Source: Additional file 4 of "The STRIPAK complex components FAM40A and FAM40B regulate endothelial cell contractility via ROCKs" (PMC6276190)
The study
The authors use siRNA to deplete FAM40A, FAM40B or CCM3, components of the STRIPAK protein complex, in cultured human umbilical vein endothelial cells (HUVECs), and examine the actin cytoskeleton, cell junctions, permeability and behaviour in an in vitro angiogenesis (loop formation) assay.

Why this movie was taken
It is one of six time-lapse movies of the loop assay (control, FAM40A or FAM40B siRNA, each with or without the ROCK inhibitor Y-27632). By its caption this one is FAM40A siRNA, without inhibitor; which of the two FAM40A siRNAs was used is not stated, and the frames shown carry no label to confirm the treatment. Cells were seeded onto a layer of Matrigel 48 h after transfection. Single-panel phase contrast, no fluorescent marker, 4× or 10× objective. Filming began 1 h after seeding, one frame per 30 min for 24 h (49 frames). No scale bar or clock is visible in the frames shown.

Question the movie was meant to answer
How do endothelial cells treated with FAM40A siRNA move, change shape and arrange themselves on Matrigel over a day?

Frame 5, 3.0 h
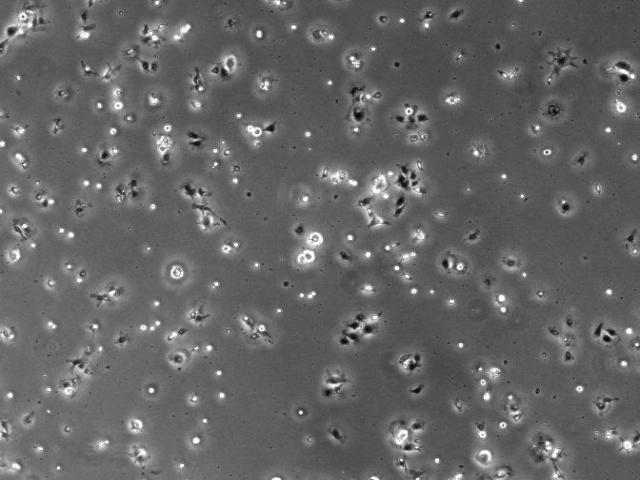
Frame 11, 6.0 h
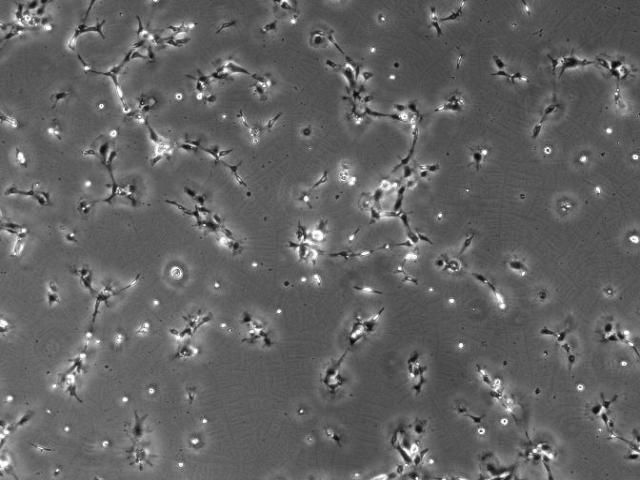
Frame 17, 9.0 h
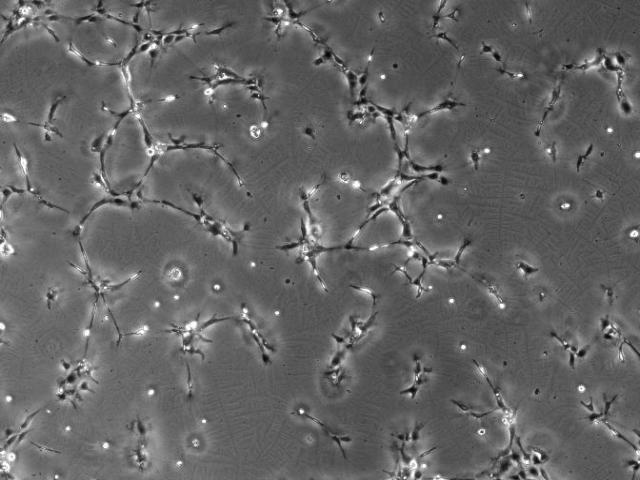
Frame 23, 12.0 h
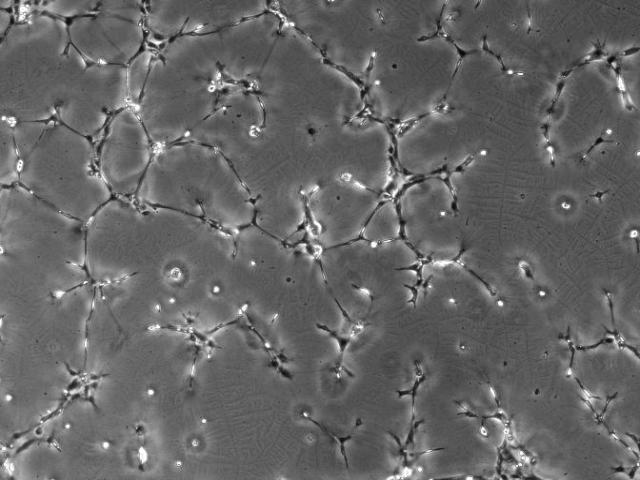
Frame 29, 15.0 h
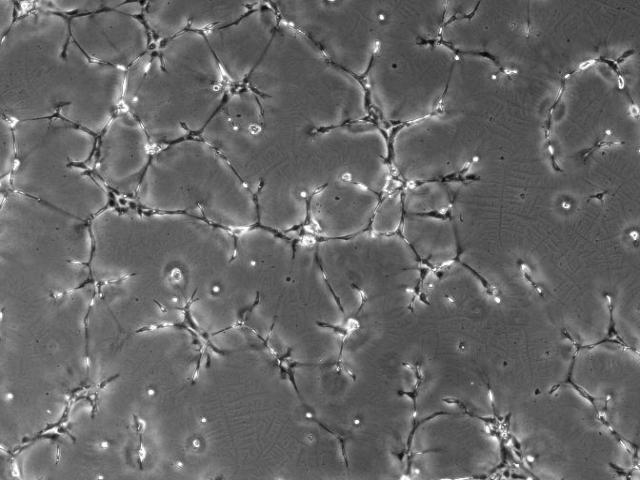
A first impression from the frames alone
A small bright body that looked inert for about 8 h elongates near 11.5 h and appears to join a chain. Frames: a small bright body keeps its place and round shape from about 3 h to 11 h, becomes spindle-shaped by 11.5–12 h, thins at 14–14.5 h, and by about 16 h a bright body sits against the chain. Inference: some bodies that look like debris are viable cells whose spreading is delayed by many hours, perhaps until neighbours' traction or gel alignment reaches them. That matters for the main confound: a lower count of flattened cells at 1 h may partly be slow spreading rather than fewer viable cells. Alternatives: debris deformed by a moving gel, or a passing process.

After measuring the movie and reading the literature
Some debris-like round cells spread hours late
A small bright ball that lay still on the gel for about eight hours stretched into a spindle and met a nearby chain, and 5 more of the 34 long-lived balls followed in the same film also spread hours late without visible contact, so some of what looks like debris is probably living cells.

What could not be tested comes first. The movie has no nuclear or viability stain, wells are not matched for density, and each condition has one field. Viability, the cause of the delay and any FAM40A effect are therefore untested.

What is seen is firm. A small ball settles at 2.5-3 h, lies still and round until 10.5 h, and lengthens from 11.0 h with a process on the side facing a chain. By 14-15.5 h it is a thin spindle touching the chain. It beads at 16 h, extends, and beads again. Nothing is seen to replace it, and the frames are steady.

It is a minority behaviour. Of 34 distinct round bodies followed for 4 h or more, 6 spread with no visible prior contact, after waits of 4.5-11.5 h, and 2 more beside a neighbour. Most of the rest stayed round, were pulled or engulfed, or already sat on cells. Three of the other five spreaders later rounded up, one extending a second time. Repeated extension and rounding is what living cells do and debris should not. This makes a living cell the best reading, although the target is small and could be a fragment or another cell type.

The gel did not stretch it: at onset five of six windows moved 0.35 px or less. But over the previous 4 h three windows had crept 1.1-1.5 px, which corrects my earlier claim of no movement. Neighbours' traction therefore remains possible. Three of six first extended toward a chain, yet isolated bodies spread as well, and spreaders were not significantly nearer to cells than static bodies (n=8, P=0.14). The mechanism is undecided.

The behaviour is not shown to be specific. Single cases appear in siFAM40B, siFAM40A+Y and, with a shorter wait, siControl. The control had only one body followed for 4 h, so absence there cannot be tested. Round bodies persist in larger numbers in some depleted fields, but density and starting state differ.

For the 1 h count, the target arrived too late to matter. Three others were present from frame 1 and spread later, so the reader's caution is right in kind, but three cells cannot explain the deficit.

The paper mentions transient protrusions and collapse, not delayed spreading; Figs 7a and 2c show uncounted small bodies. The nearest opened work is PMC4133044, on endothelial cells that elongate and join on compliant gel. What remains is a modest caution: in this assay, a round body in an early frame should not be scored as dead.

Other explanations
1. Debris passively stretched by moving gel (about 3%). At onset (frames 20-22) five of six windows moved 0.35 px or less; one, at (285,332), gave 1.4 px. Over the 4 h before onset three of six windows had crept about 1.1-1.5 px. This corrects my earlier statement of no gel shift. That strain is far too small to turn a 4-5 px ball into a long spindle, and it would not make it round again.
2. Another cell or process moving in (about 4%). None seen; movement wholly within 30 min is not excluded.
3. Fragment or other cell type, e.g. a leukocyte (about 7%). The target is among the smallest bodies, so not excluded.
4. Triggered by neighbours' traction or gel alignment (about 25% as a contribution). For: slow gel creep before onset, some of it toward the chain, and target, (156,305) and (622,361), 3 of 6, first extend toward a nearby chain. Against: isolated bodies (608,291), (382,19) and (30,159) spread too; spreaders were not significantly nearer to cells than static bodies (mean rank 0.39, chance 0.5, n=8, P=0.14). Direction was judged by eye without a chance test.
5. Slow spreading specific to FAM40A loss (about 8%). Round bodies left at frame 5: siFAM40A 15/100, siFAM40A+Y 16/80, siFAM40B 38/129, siControl 3/62, siControl+Y 3/24, siFAM40B+Y 2/40. One field each; density, frame number and starting state differ, and early drifting bodies are lost from tracks.

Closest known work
Nearest opened: PMC4133044 (keyword passages). Model plus bovine endothelial cells on compliant gel that 'join together and elongate into a network'. Same: cells on soft gel elongate and join during network formation. Different: no waiting time or reversal for debris-like round cells found in the passages read; it proposes neighbour strain as cause, which I could not show.
PMC2711623 (opened by keyword): on soft fibrin, spreading and alignment depend on neighbours' gel strain. Different: fibroblasts and hMSCs; no hours-late spreading found.
PMC6834294 (opened by keyword): Matrigel patterning as contraction of a cell-gel composite. Different: nothing found on single round cells.
Not opened, abstracts only: PMC9424768, PMC11118126 (traction communication in airway smooth muscle); PMC6310885 (fibroblast spreading in minutes to 2 h).
What is left as new: only the description of waits of 4.5-11.5 h and of reversal in a few bodies. Nine searches found no title or abstract reporting it, which is weak evidence of absence.

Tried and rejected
Went against my reading or first report: (a) 40 tracks are 34 bodies, since six were repeat tracks; (b) gel did creep about 1.1-1.5 px in three of six windows over 4 h before onset, missed by the whole-pixel test; the sub-pixel version recovered an imposed 0.3-0.6 px shift only to within about 0.4 px; (c) one window moved 1.4 px at onset; (d) in a wider survey 37 of 116 good windows moved 1 px or more over 4 h, some of them probably cell edges; (e) (543,146) is no longer a clear case.
Also dropped: low-threshold segmentation merging halos; distance to nearest cell as predictor, n=8, P=0.14, with a flickering cell mask; gel shift around (156,305) and (608,291), where correlations were too low or cells too near; round-body persistence as a gene effect; dark-area values in the siFAM40B and siFAM40B+Y movies, which flicker.
Could not be run: nuclear or live/dead stain, density-matched wells, blinded second scorer.

